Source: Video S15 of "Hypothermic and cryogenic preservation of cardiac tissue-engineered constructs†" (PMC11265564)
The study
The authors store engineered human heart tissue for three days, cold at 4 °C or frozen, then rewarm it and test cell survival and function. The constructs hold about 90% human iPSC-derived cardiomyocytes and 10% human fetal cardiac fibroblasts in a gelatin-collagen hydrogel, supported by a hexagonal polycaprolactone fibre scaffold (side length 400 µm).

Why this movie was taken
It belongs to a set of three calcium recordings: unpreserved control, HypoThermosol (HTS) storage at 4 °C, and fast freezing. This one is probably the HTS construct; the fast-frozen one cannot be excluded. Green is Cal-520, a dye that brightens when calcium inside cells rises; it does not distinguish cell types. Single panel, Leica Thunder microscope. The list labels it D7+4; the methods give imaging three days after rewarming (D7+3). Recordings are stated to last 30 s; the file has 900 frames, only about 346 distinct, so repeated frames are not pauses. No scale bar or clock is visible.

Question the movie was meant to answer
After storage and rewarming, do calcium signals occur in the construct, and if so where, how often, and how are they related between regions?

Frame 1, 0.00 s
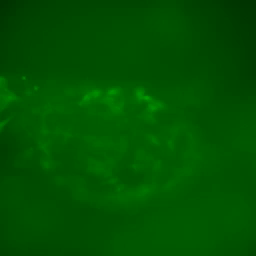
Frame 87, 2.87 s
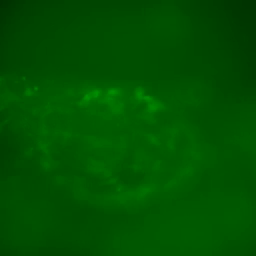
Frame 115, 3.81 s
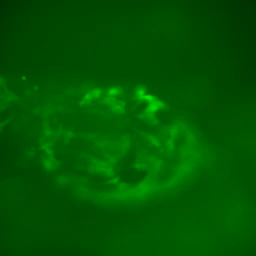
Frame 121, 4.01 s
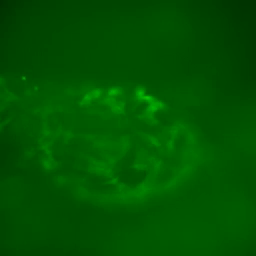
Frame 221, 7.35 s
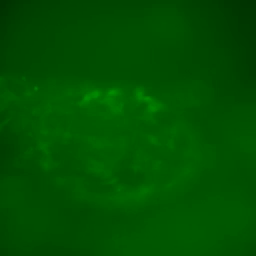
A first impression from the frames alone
Every network beat is followed by one extra far-edge firing, and the opening frames fit a seventh case. After all six beats the group fires once more, 1.5-1.65 s after the network's rise, without a network response. The movie also opens with this group high and falling within the first second, while the network is slightly above its later resting level. If an unseen beat came one usual spacing (about 4.7 s) before the first, at about -1.8 s, its extra firing would rise near -0.25 s and end near 0.5 s, about as seen. A tightly timed single echo points to triggered activity, a reset pacemaker or re-entry by another path. Delayed afterdepolarisations are established in calcium-stressed cardiomyocytes; whether they act here is inference.

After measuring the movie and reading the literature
Heart-tissue island repeats after every network beat
In one recording of engineered heart tissue, probably cold-stored, a small island of cells at the edge lights up a second time about 1.5 seconds after each of the six network beats without the network responding, yet in two of those six beats the island lights up before the network.

The cause cannot be decided from this movie: pacing, voltage imaging, drugs, cutting the bridge and a longer recording are all missing, and there is one island in one recording.

What is seen is clear. The construct, probably stored cold, beats six times in 30 s. After 6 of 6 beats the island at the left edge fires once more, 1.5-1.66 s after the network rise. The firing is large and involves the whole visible island. The network does not respond in any of the six, although the same measure finds all six real beats. One of six detection thresholds counts a thirteenth island event. The opening frames fit a seventh case, but its beat was not filmed.

The first reader's picture of an echo that always follows is too simple. The network leads in 4 of 6 beats; the island leads in 2 of 6, by about one acquired frame in beat 3 and 0.13-0.18 s in beat 4, with the same sign at every threshold. Frames 503-507 show a bright island beside a dark network. Beat 4's island firing came 1.53 s after an extra firing that had not conducted.

The best account is a weakly coupled island with a tendency to fire about every 1.5 s, reset by the network, blocked while the network recovers, and able to drive it after rest. Resetting, block and driving are inferred. Several results count against a stronger version. Five of six extra firings are not followed by another 1.5 s later. Left-to-right spread in beats 3 and 4 is not resolved. A tighter timing from whichever fired last vanished at other thresholds. Triggered activity remains open, though alone it does not explain why the island, silent for 4.6 s, preceded beat 3. Off-frame tissue is also possible.

The pattern is absent from the other two calcium movies. The control beats as one. The presumed fast-frozen sample has separate clusters, 3 of 15 pairs holding phase. One movie per condition does not show that storage causes the pattern, and the HTS brightfield movies could not test it.

The source paper plots transient shape, amplitude, upstroke and beats per minute, not this. The nearest opened work is PMC7523067, where a human cardiomyocyte graft alternately follows and drives host heart. PMC12900431 models resetting with block, giving bigeminy. What remains new is the combination in one engineered construct: a blocked extra firing after every filmed beat, from an island that sometimes fires first. It is a new case of a known kind.

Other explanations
1. Triggered activity in the island (delayed afterdepolarisation): about 23%. For: fixed coupling, one extra firing after most beats. Against: before beat 3 the island was silent for 4.6 s and still fired first, so triggering alone does not explain that beat (1 of 6). Untested here.
2. Off-frame tissue drives the island: about 15%. For: the island touches the left edge. Against: the network leads in 4 of 6 beats, earliest at the lower right, so an off-frame left source is not the whole story.
3. Reciprocation or re-entry: about 8%. For: fixed delay. Against: no travelling activation seen in the frame between the network rise and the extra firing. Network calcium stays high about 0.9 s after its rise, so a slow hidden or off-frame path is not excluded.
4. Artefact: under 3% (echo map, nearby cells with different rhythm).
5. Chance alignment of two independent clocks: under 2%; 6 of 6 extra firings fall in a 0.11 s window.

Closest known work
Nearest: PMC7523067 (opened in passages). Human stem-cell-derived cardiomyocyte grafts in injured hearts: the same graft follows the host at times and drives it at times. Same: a coupled island switching between follower and driver. Left as new: one blocked extra firing after 6 of 6 beats, inside a stored engineered construct.
PMC12900431 (opened in passages): phase resetting of hiPSC-cardiomyocyte spheroids, with a modulated parasystole model that has conduction delay and refractory block and gives bigeminy and N:M locking. Same: logic of the best explanation. Differs: stimulated spheroids and patient ECGs, not a filmed island and network.
PMC5644204 (opened in passages): progenitor cells co-cultured with rat cardiomyocytes slow conduction and raise spontaneous rhythm. No one-to-one extra firing in the passages read.
PMC6864514 (search abstract only): pacemaker nodes and source-sink mismatch; background.
Search covered titles and abstracts of open papers; older work on coupled heart-cell aggregates did not appear and was not read.

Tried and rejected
Extra firing timed from whichever fired last, island or network: first gave a 43 ms range. On re-test at six thresholds the values ran 1.41-1.62 s, and were 1.41-1.54 or 1.43-1.62 s within single thresholds, no tighter than timing from the network. Dropped.
Left side of the network leading in beats 3-4: not resolved against the bottom region.
Nearby cells as a hidden clock: no locking detected, n = 6 beats and 12 island firings.
Lower-left defocused region: its own times, no 1.5 s clock; some firings coincide with network beats, so partial coupling is possible.
Small network response to extra firings: none, while the same measure finds 6 of 6 beats.
Control: 900 of 972 scored blocks count exactly 14 firings. Fast-frozen file: separate clusters, but not all independent as I first wrote. 3 of 15 cluster pairs hold a near-constant phase (R 0.94, 0.82, 0.76), with similar periods near 2.8-2.9 s; no one-extra-per-beat pattern was seen in the six regions timed.
HTS brightfield s003 and s013: common tissue motion dominates; no usable test.

